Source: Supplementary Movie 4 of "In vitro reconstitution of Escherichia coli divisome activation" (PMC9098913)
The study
The authors put purified E. coli cell division proteins on a glass-supported lipid bilayer and film them by dual-colour TIRF microscopy. They compare FtsA, which anchors FtsZ filaments to the membrane, with the mutant FtsA R286W. There are no cells in the movie.

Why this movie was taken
It tests the mutant at four bulk concentrations, left to right 0.1, 0.2, 0.4 and 0.8 µM, with FtsZ kept at 1.25 µM. Top row, grey: Alexa488-FtsZ. Bottom row, cyan: Cy5-FtsA R286W. The movie is matched to figure panels made from differential images (consecutive frames subtracted, to pick out the growing ends of filament bundles), so these are most likely differential images, though the frames do not say so; bright spots would then be signal gained between frames, not total protein. Acquired at 2 s per frame; the printed clock runs from 00:00 to 10:26 min, so the file probably does not show every acquired frame. Scale bars 5 µm.

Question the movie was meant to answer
How do the changing FtsA R286W and FtsZ signals relate to each other in space and time, and does this depend on FtsA R286W concentration?

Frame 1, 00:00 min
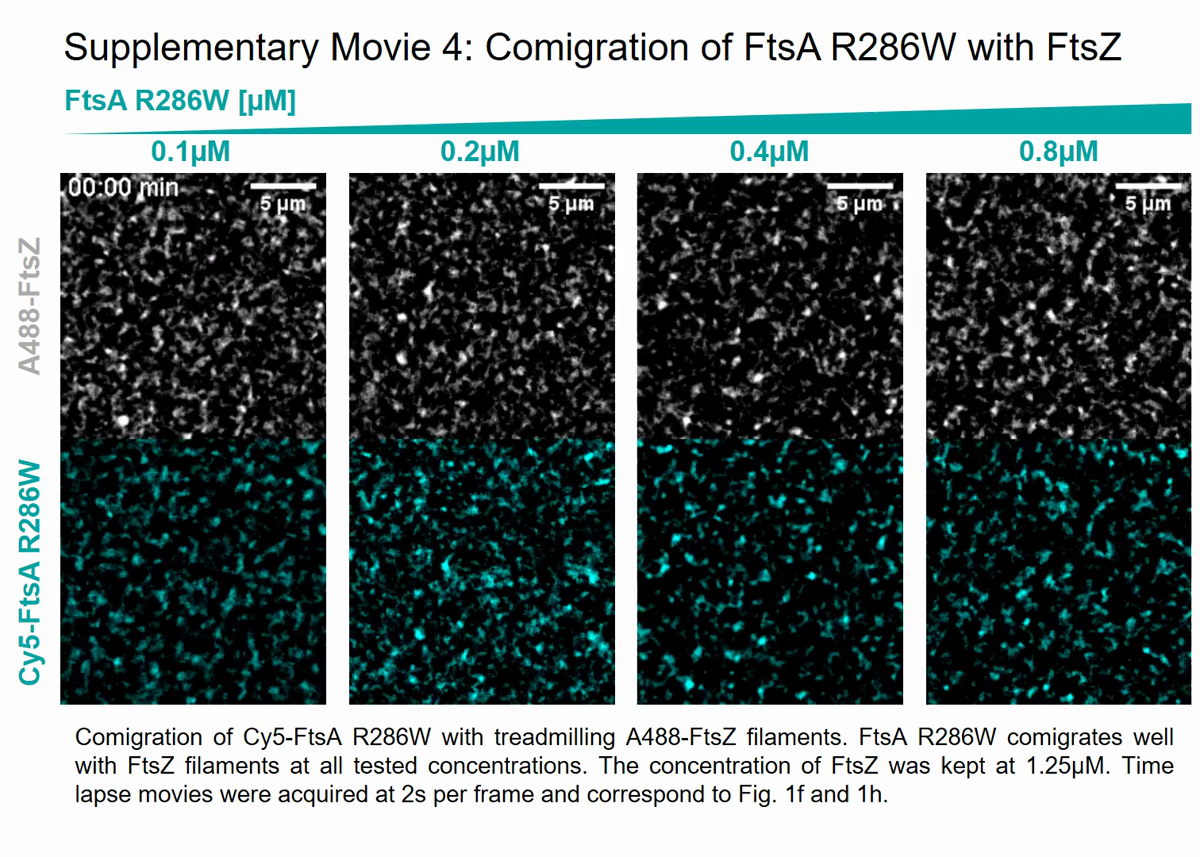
FtsZ, a tubulin relative, polymerises with GTP into filaments that treadmill, gaining subunits at one end and losing them at the other, so the polymer pattern travels while individual subunits stay roughly in place. FtsZ cannot bind lipid itself; FtsA, an actin homologue, binds its C-terminal tail and anchors it to the bilayer through an amphipathic helix. In cells this pair organises the division ring and helps pass its dynamics to the cell wall synthesis machinery. R286W is a hyperactive mutant, known from other work to bypass some division proteins and thought to self-associate less than wild type. The experiment asks whether this anchor follows moving FtsZ ends, and whether an eightfold rise in its concentration alters that.

FtsZ is already on the membrane at every concentration, so this is an assembled system rather than the onset of recruitment. If these are differential images, the short, scattered patches mark where bundles have just gained protein, and the dark gaps need not be empty. FtsA R286W gains signal in many of the same places: at 0.8 µM both proteins trace the same curved segment, and at 0.4 µM several bright FtsZ patches have FtsA R286W counterparts. That shows co-localisation; comigration, and any lag between them, needs later frames. Patch brightness cannot rank the amount of bound anchor.

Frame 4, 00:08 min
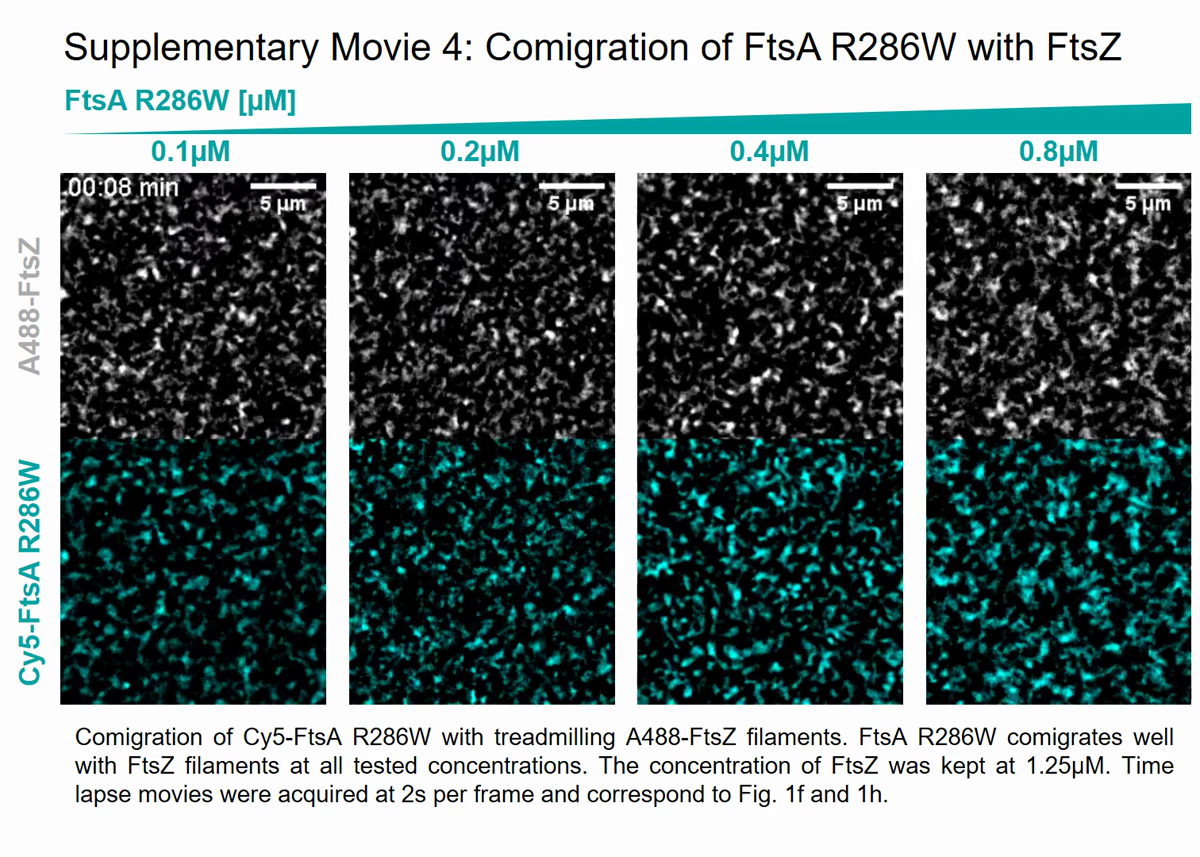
FtsZ filaments are exchanging their growing zones within seconds, and FtsA R286W renews its sites of gain on a similar timescale. Most patches can still be recognised after 2 s, but by 6 to 8 s the pattern is largely redrawn at all four concentrations. Each map appears to sum gain over roughly 10 s, so neighbouring frames overlap and a single binding event would linger; true turnover may be faster than the pattern suggests. At 0.8 µM the curved segment shared by both proteins no longer stands out in either, and both now gain signal in the same central cluster. This fits an anchor that binds where new FtsZ polymer offers its tails and leaves as that polymer disassembles. Turnover alone, without tracked patches, does not show direction or lag: at typical in vitro treadmilling speeds, tens of nanometres per second (PMC5979038), an end would advance less than about half a micrometre here.

FtsA R286W gain looks stronger field-wide at 0.4 and 0.8 µM, and FtsZ gain more diffuse at 0.8 µM. So fast and uniform a shift may reflect focus or scaling, so I would not read it as recruitment yet.

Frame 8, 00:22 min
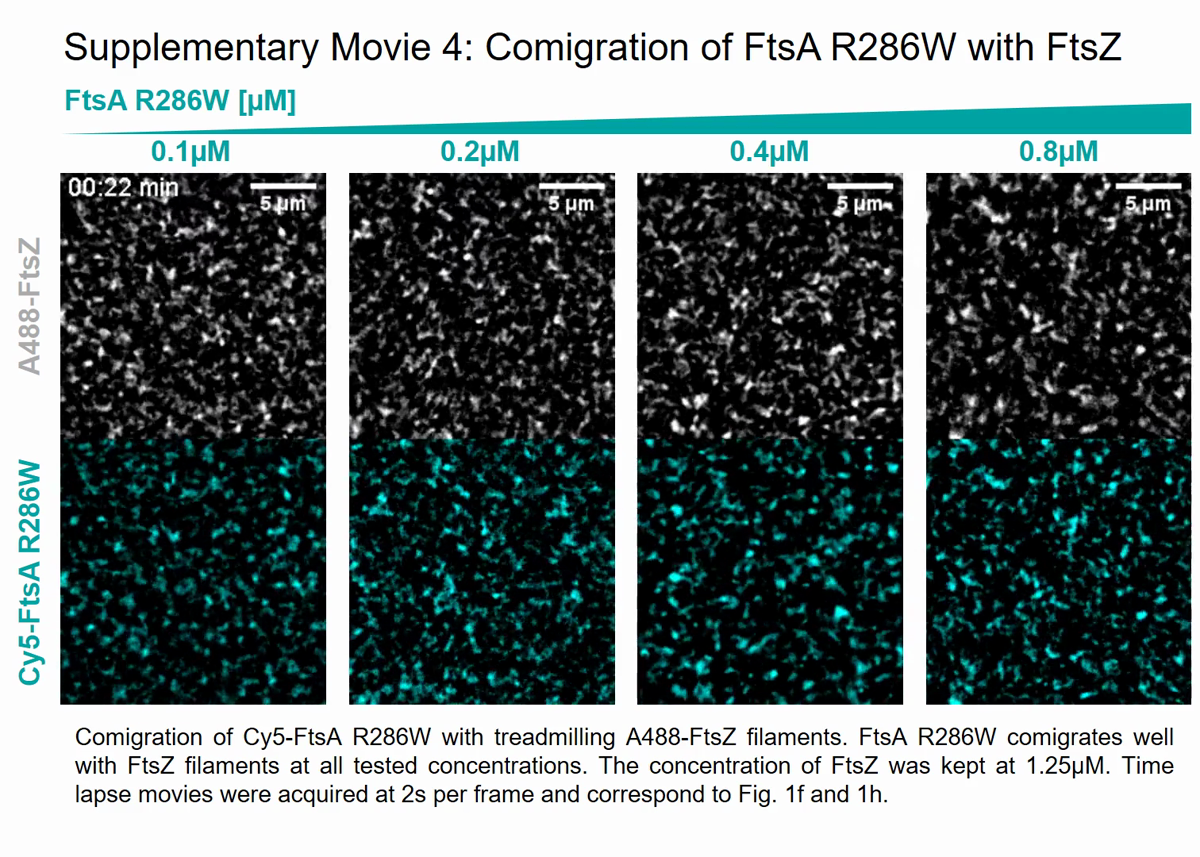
FtsZ keeps rebuilding its growing zones at all four concentrations, and some paired sites show FtsA R286W persisting and fading alongside the FtsZ it anchors. At 0.4 µM a compact site gains both proteins at 16, 18 and 22 s, and at 0.8 µM a short streak is shared at 18 and 22 s, while most surrounding patches are redrawn. This supports anchors continually joining new polymer and weakens a purely chance overlap. These sites barely move, so they show linked gain rather than travel. Lags shorter than the 2 s sampling would go unseen.

The stronger signal at 0.8 µM was a burst: gain in both proteins peaked across the field near 12 s and had fallen back to separate patches by 22 s. A lasting rise in recruitment is therefore unlikely. A brief shared wave of binding remains possible, but the uniformity suggests a focus shift, which subtraction would exaggerate. The burst says little about anchor concentration.

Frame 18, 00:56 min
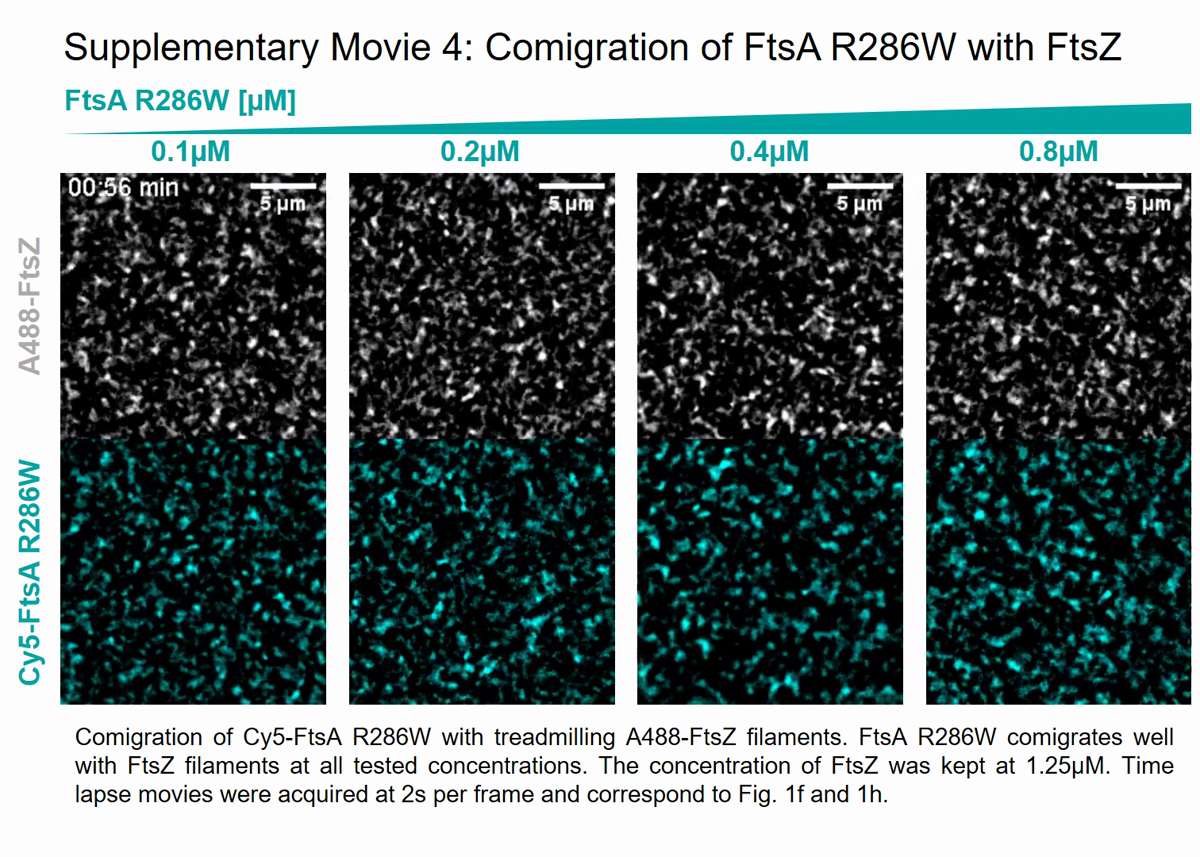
FtsZ and FtsA R286W keep turning over: by 56 s both have redrawn their sites of gain at all four concentrations, but the short, scattered texture of those sites is unchanged. That is what treadmilling should give while GTP lasts, with assembly balanced by loss. Subtraction removes polymer that stays put, so the scattered texture does not mean that the filaments themselves are scattered. The unsubtracted companion movie of the same fields (Supplementary Movie 3) shows a dense network of curved bundles, with rings of one to two micrometres clearest from 0.2 to 0.8 µM.

At 0.8 µM, a compact site gains FtsZ and FtsA R286W together at 46 and 48 s, then no longer stands out by 56 s. The anchor therefore joins and leaves the same short-lived zones even at the highest concentration, probably by rebinding to tails on newly added polymer. The site stays nearly in place, so it shows linked gain without direction.

FtsA R286W gain at 0.8 µM also thins across the field at 32 s and recovers by 46 to 56 s. This second reversible swing makes a lasting concentration effect harder to infer from brightness; focus remains a possible cause.

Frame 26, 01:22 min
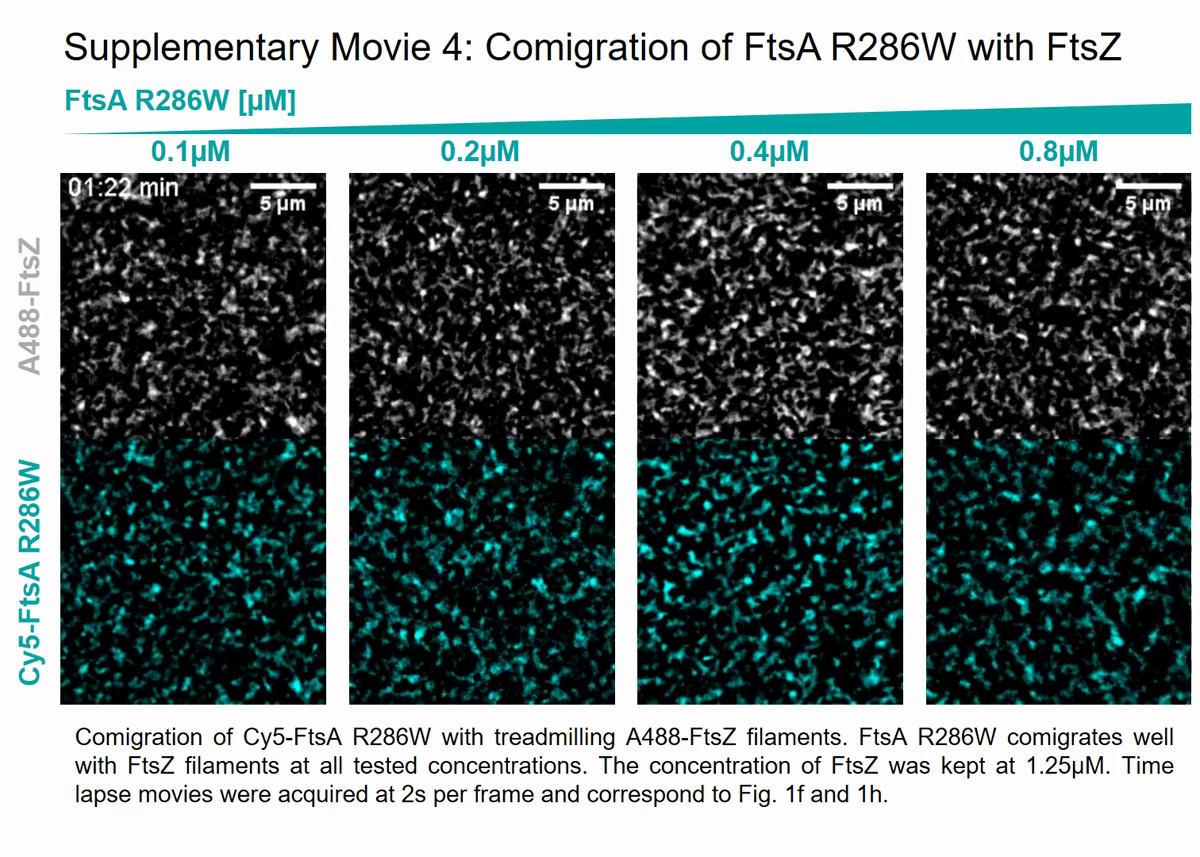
FtsZ continues to turn over its growing zones at all four concentrations, and FtsA R286W redraws its sites of gain with it, so exchange continues past 80 s. At 0.4 µM, FtsZ gains along a short elongated streak at 66 and 68 s, with an FtsA R286W counterpart. Anchor joining along a growing bundle would explain this, though two time points cannot fix direction or lag.

By 82 s at 0.4 µM, both proteins gain in many short streaks sharing one tilt across the field, a pattern absent at 78 s. Treadmilling bundles would be unlikely to align that fast. In the companion unsubtracted movie the whole field shifts by about 0.04 µm over several seconds here, in both channels, and sharpness changes as well. A shift that small, subtracted, probably outlines existing polymer, so overlap here is weak evidence for shared growth.

FtsA R286W gain meanwhile weakens at 0.8 µM after 68 s while strengthening at 0.4 µM, again not tracking concentration.

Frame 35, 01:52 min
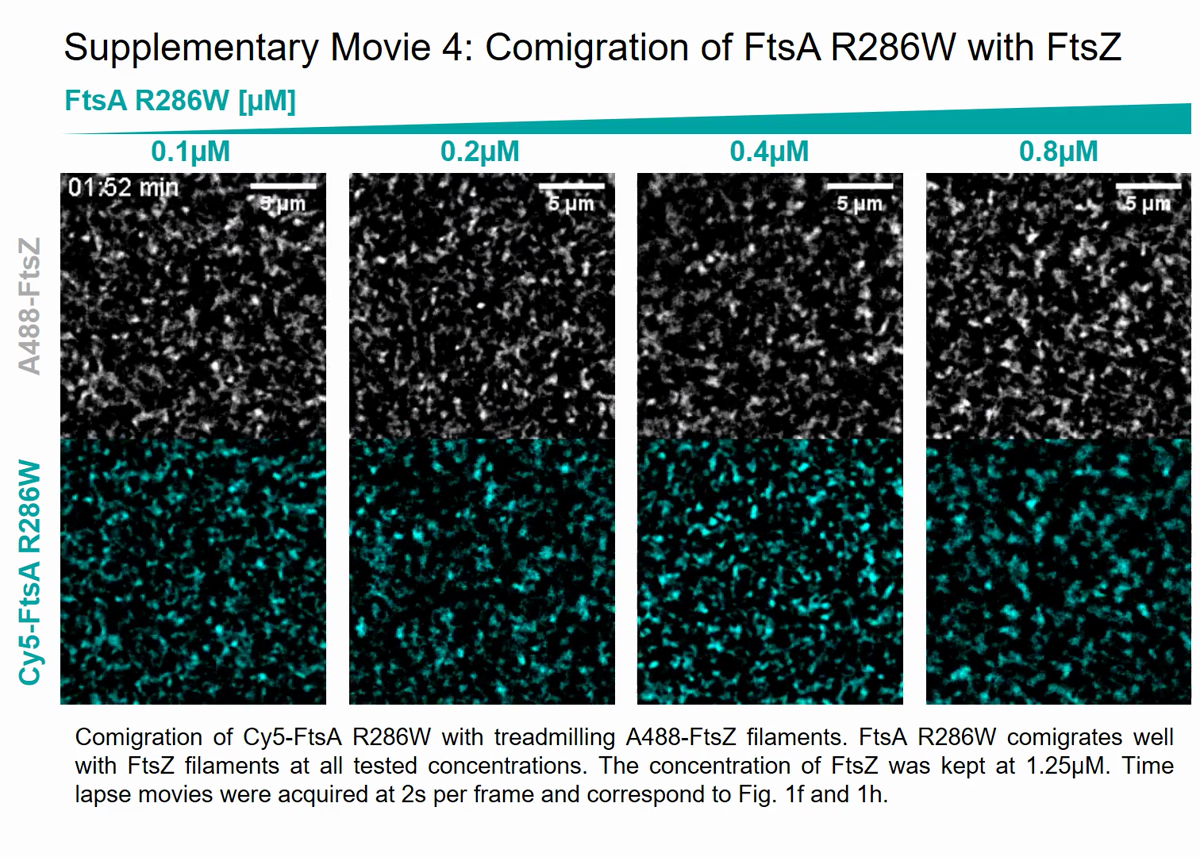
FtsZ and FtsA R286W continue to exchange at all four concentrations, and their gain now shows travel when averaged over all sites. Over the first minute and a half, FtsZ gain reappears about 0.5 to 0.6 µm from where it was 13 s earlier and about 0.9 to 1.1 µm away after 26 s, an advance of roughly 30 to 40 nm/s, within the range reported for treadmilling on bilayers (PMC5979038). FtsA R286W gain follows earlier FtsZ gain outward at much the same pace, as comigration predicts, with no ordering by concentration.

Single sites are harder to follow, because an end moves less than a patch width in a few seconds. At 0.4 µM, FtsZ gains in a branched patch at 92 and 98 s, with an FtsA R286W counterpart clearest at 98 s, and by 112 s it no longer stands out. Branching probably marks a junction between bundles.

The shared tilt at 0.4 µM is gone by 92 s, and at 0.8 µM both proteins briefly form parallel streaks at 102 to 104 s that are gone by 112 s. Such reversible alignment supports a small shift over filament reorganisation. By 112 s at 0.4 µM, FtsZ gain has weakened while FtsA R286W gain stays strong; differing focus or scaling could cause that.

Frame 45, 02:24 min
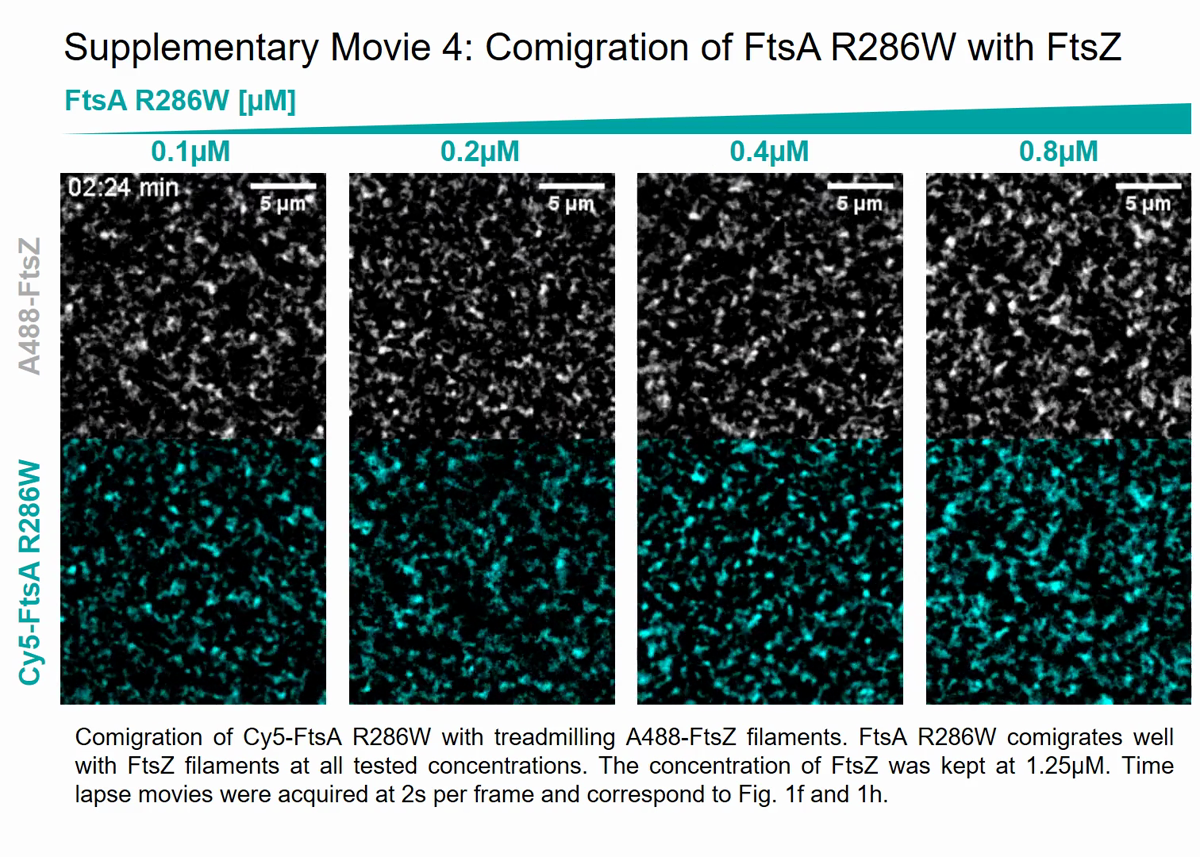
FtsZ keeps redrawing its growing zones at all four concentrations, and FtsA R286W continues to exchange with them through 144 s. At 0.8 µM, a compact site gains both proteins at 134 and 138 s while many neighbouring patches change, as expected if anchors keep binding tails on newly added polymer. The site does not visibly travel, but at about 40 nm/s an end would move less than 0.2 µm between those times, so its stillness does not argue against treadmilling.

FtsA R286W gain at 0.8 µM then swings sharply: it is sparse at 134 to 138 s but strong across the field by 144 s, with broader, more connected patches, and FtsZ gain rises too. FtsA R286W gain at 0.4 µM shows no matching surge. A shared pulse of membrane binding could do this, but the unsubtracted companion movie of this field sharpens abruptly in the FtsA R286W channel at this point. Subtracting a blurred frame from a sharp one would brighten every bundle at once, so refocusing is the likelier cause.

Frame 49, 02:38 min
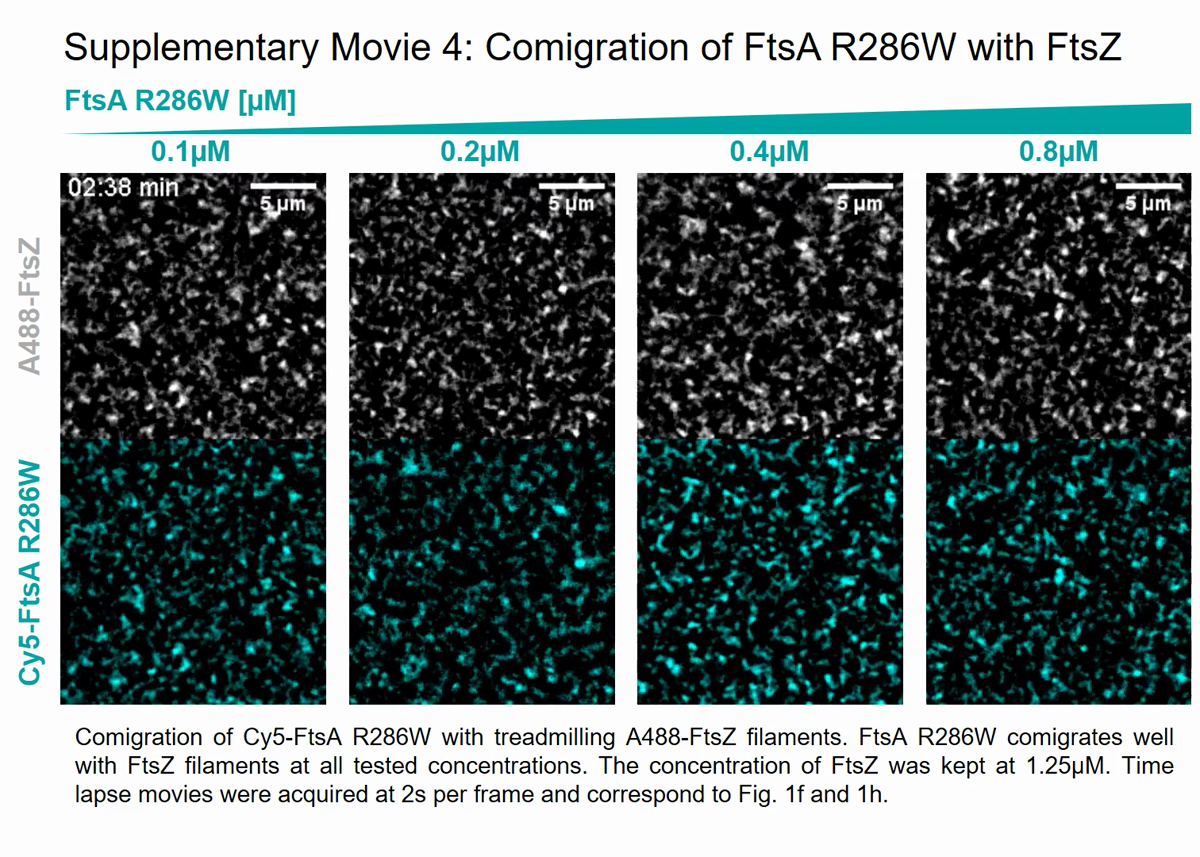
FtsZ and FtsA R286W exchange through another brief surge at 0.8 µM without settling into a new state. Gain in both proteins stays strong across the field at 148 to 150 s, falls by 154 s and returns to finer, separate patches by 158 s. The rise was therefore not lasting recruitment, and because the same field sharpens at this moment in the unsubtracted companion movie, it probably reflects refocusing.

Local pairing survives these swings. At 0.8 µM, both proteins gain along an upright streak at 148 and 150 s that still stands out in both at 158 s, after the surge has faded. At 0.4 µM, a thin curved segment appears in both at 148 and 150 s. At 0.1 µM, FtsZ and FtsA R286W share compact sites at 154 and 158 s, so even scarce anchor joins new polymer. These sites hold for roughly 10 to 20 s, little longer than the interval over which each map sums gain, so each may be only one or two growth events. None is held long enough to show travel by itself.

